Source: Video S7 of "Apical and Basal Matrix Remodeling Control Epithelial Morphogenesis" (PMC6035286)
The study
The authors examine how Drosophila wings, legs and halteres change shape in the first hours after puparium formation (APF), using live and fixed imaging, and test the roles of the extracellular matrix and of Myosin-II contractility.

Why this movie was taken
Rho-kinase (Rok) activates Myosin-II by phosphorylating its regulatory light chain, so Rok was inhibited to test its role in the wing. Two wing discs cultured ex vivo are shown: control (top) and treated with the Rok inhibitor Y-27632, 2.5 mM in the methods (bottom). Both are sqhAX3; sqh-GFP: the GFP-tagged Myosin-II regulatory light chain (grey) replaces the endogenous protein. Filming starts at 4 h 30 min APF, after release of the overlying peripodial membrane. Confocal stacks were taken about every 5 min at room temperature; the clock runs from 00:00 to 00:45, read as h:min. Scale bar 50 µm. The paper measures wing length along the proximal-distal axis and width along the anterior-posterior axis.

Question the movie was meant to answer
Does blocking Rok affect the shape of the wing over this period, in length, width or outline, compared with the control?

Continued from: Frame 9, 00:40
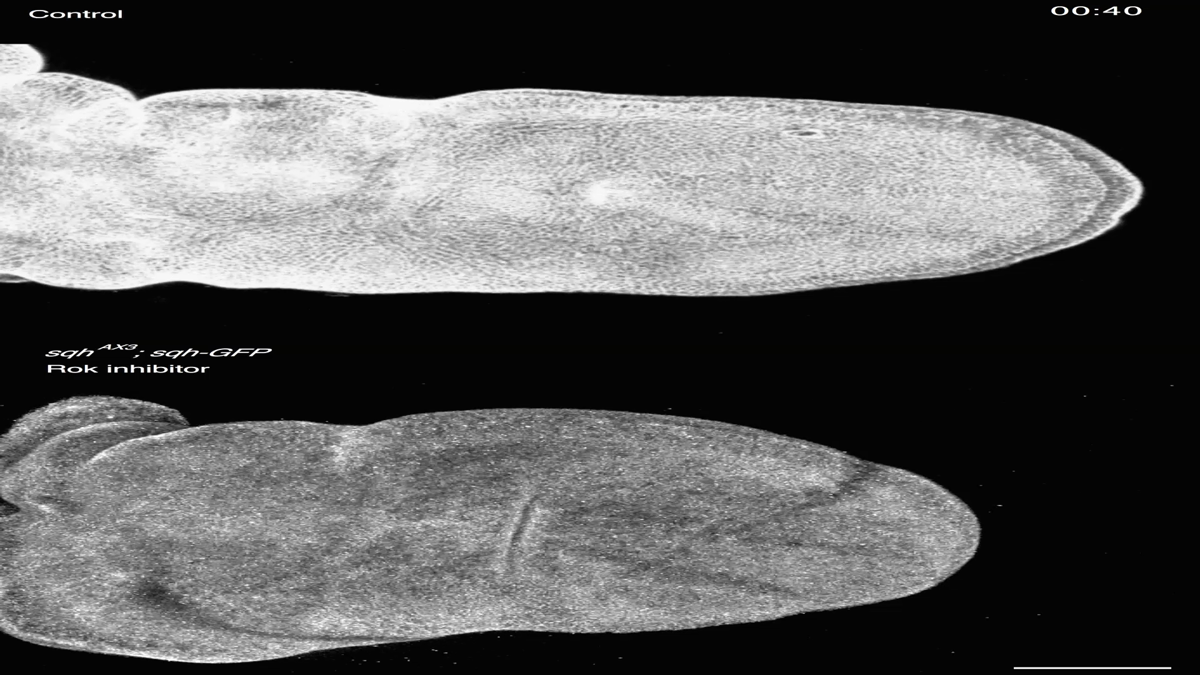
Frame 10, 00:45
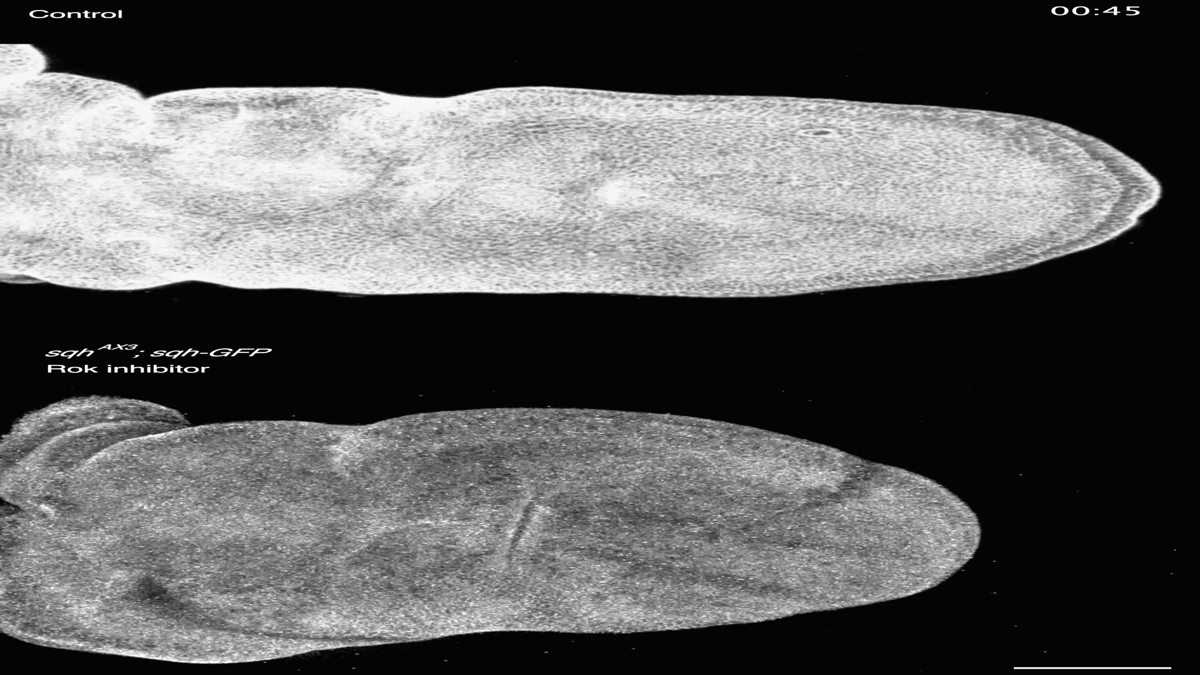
The control blade is still moving distally, with a little extension. Its tip advances nearly 6 µm while the hinge cleft moves about 2 µm, so the outline lengthens by about 1%. Tissue near the cleft moves 3-4 µm, and the mid-blade bright spot and the pit each move 4-5 µm. Stretching is again slight, lying between hinge and mid-blade and beyond the pit, and most of the advance is shared by the whole blade. Width rises by another 1% or so, so the wing is enlarging slightly in both axes.

The Rok-inhibited wing keeps its blunt tip, length and width, with granular Sqh-GFP, and its mid-blade groove persists.

Over 45 min, the control's width fell by about 20% and then recovered slightly, a net loss of 14-19%. Its outline ended about 3% longer from cleft to tip, but the distance from a proximal-blade patch to the tip ended 3-4% shorter, so net elongation is uncertain. The treated wing's width stayed within about 3%, and it shortened by a few percent. Rok-dependent Myosin-II tension probably supports the narrowing, although at millimolar doses Y-27632 may inhibit other kinases such as aPKC, and each condition is one wing.

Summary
The everting wing is a folded epithelial sheet in which Rok keeps Myosin-II active, so that cells can pull on one another through their apical junctions. In the control, Sqh-GFP marks a continuous mesh consistent with that network. From 00:00 to 00:25 the wing contracted in both axes: width fell by about 20%, and surface features at both ends moved toward mid-blade, shortening the distance from proximal blade to tip by about 6%. The outline from hinge cleft to tip dipped by only about 3%, because the cleft is a shifting fold overlap. From 00:25 to 00:45 the blade moved distally, largely as a unit; the tip advanced almost 20 µm, but the tissue itself extended by only about 3%, and width recovered by 2-4%.

In the Rok-inhibited wing, Sqh-GFP was granular from the first frame, suggesting that junctional Myosin-II was already dispersed. Width stayed within about 3% and the outline stayed blunt. The tip retracted about 5 µm, mostly by 00:25, and the blade ended 2-4% shorter. A mid-blade groove lengthened and deepened steadily.

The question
Yes, in this pair blocking Rok affected wing shape, but mainly width and outline. The control ended 14-19% narrower than it began, slender and tapered; the treated wing kept its width and stayed broad and blunt.

The effect on length is less certain. The control's outline ended about 3% longer from cleft to tip, but about 3-4% shorter from a proximal-blade patch to the tip. What is clear is that its blade advanced after 00:25, whereas the treated wing did not. In the same study's E-cad-GFP control, the wing narrowed by about 16% and lengthened over the same time, so this control's early shortening is not typical.

Myosin-II tension is the likely link. However, each condition is one wing, the treated wing was already shorter and blunter at 00:00, tilt affects projected size, and millimolar Y-27632 may inhibit other kinases.

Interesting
1. The control's projected area fell by about 22% by 00:25, then partly recovered, to about 15% below its start. Contraction and later enlargement in both axes look more like a sheet thickening or doming and then flattening than like cell rearrangement alone; the later phase could be the start of wing expansion. Moderately sure; tilt could contribute. Test: measure thickness and true surface area in 3D, and track segmented cells.

2. Sqh-GFP brightened by about a third in the control, mostly by 00:25, while the treated wing dimmed by about 15%, mostly by 00:15. Myosin-II may become concentrated as area shrinks, but both stacks seem to have been reset between 00:15 and 00:20, and tissue depth or display scaling could contribute. Low confidence. Test: measure Sqh-GFP against a membrane marker at fixed settings, stain for phosphorylated Sqh, and measure recoil after laser cuts.

3. A second Sqh-GFP line began along one side of the distal edge at 00:20, was complete by 00:25 and persisted. A similar line appears in the E-cad-GFP control during expansion, so it probably marks the wing margin or a curled edge rather than needing a special Myosin-II cable. Low confidence. Test: co-image wing-margin markers in cross-section, then cut the line.

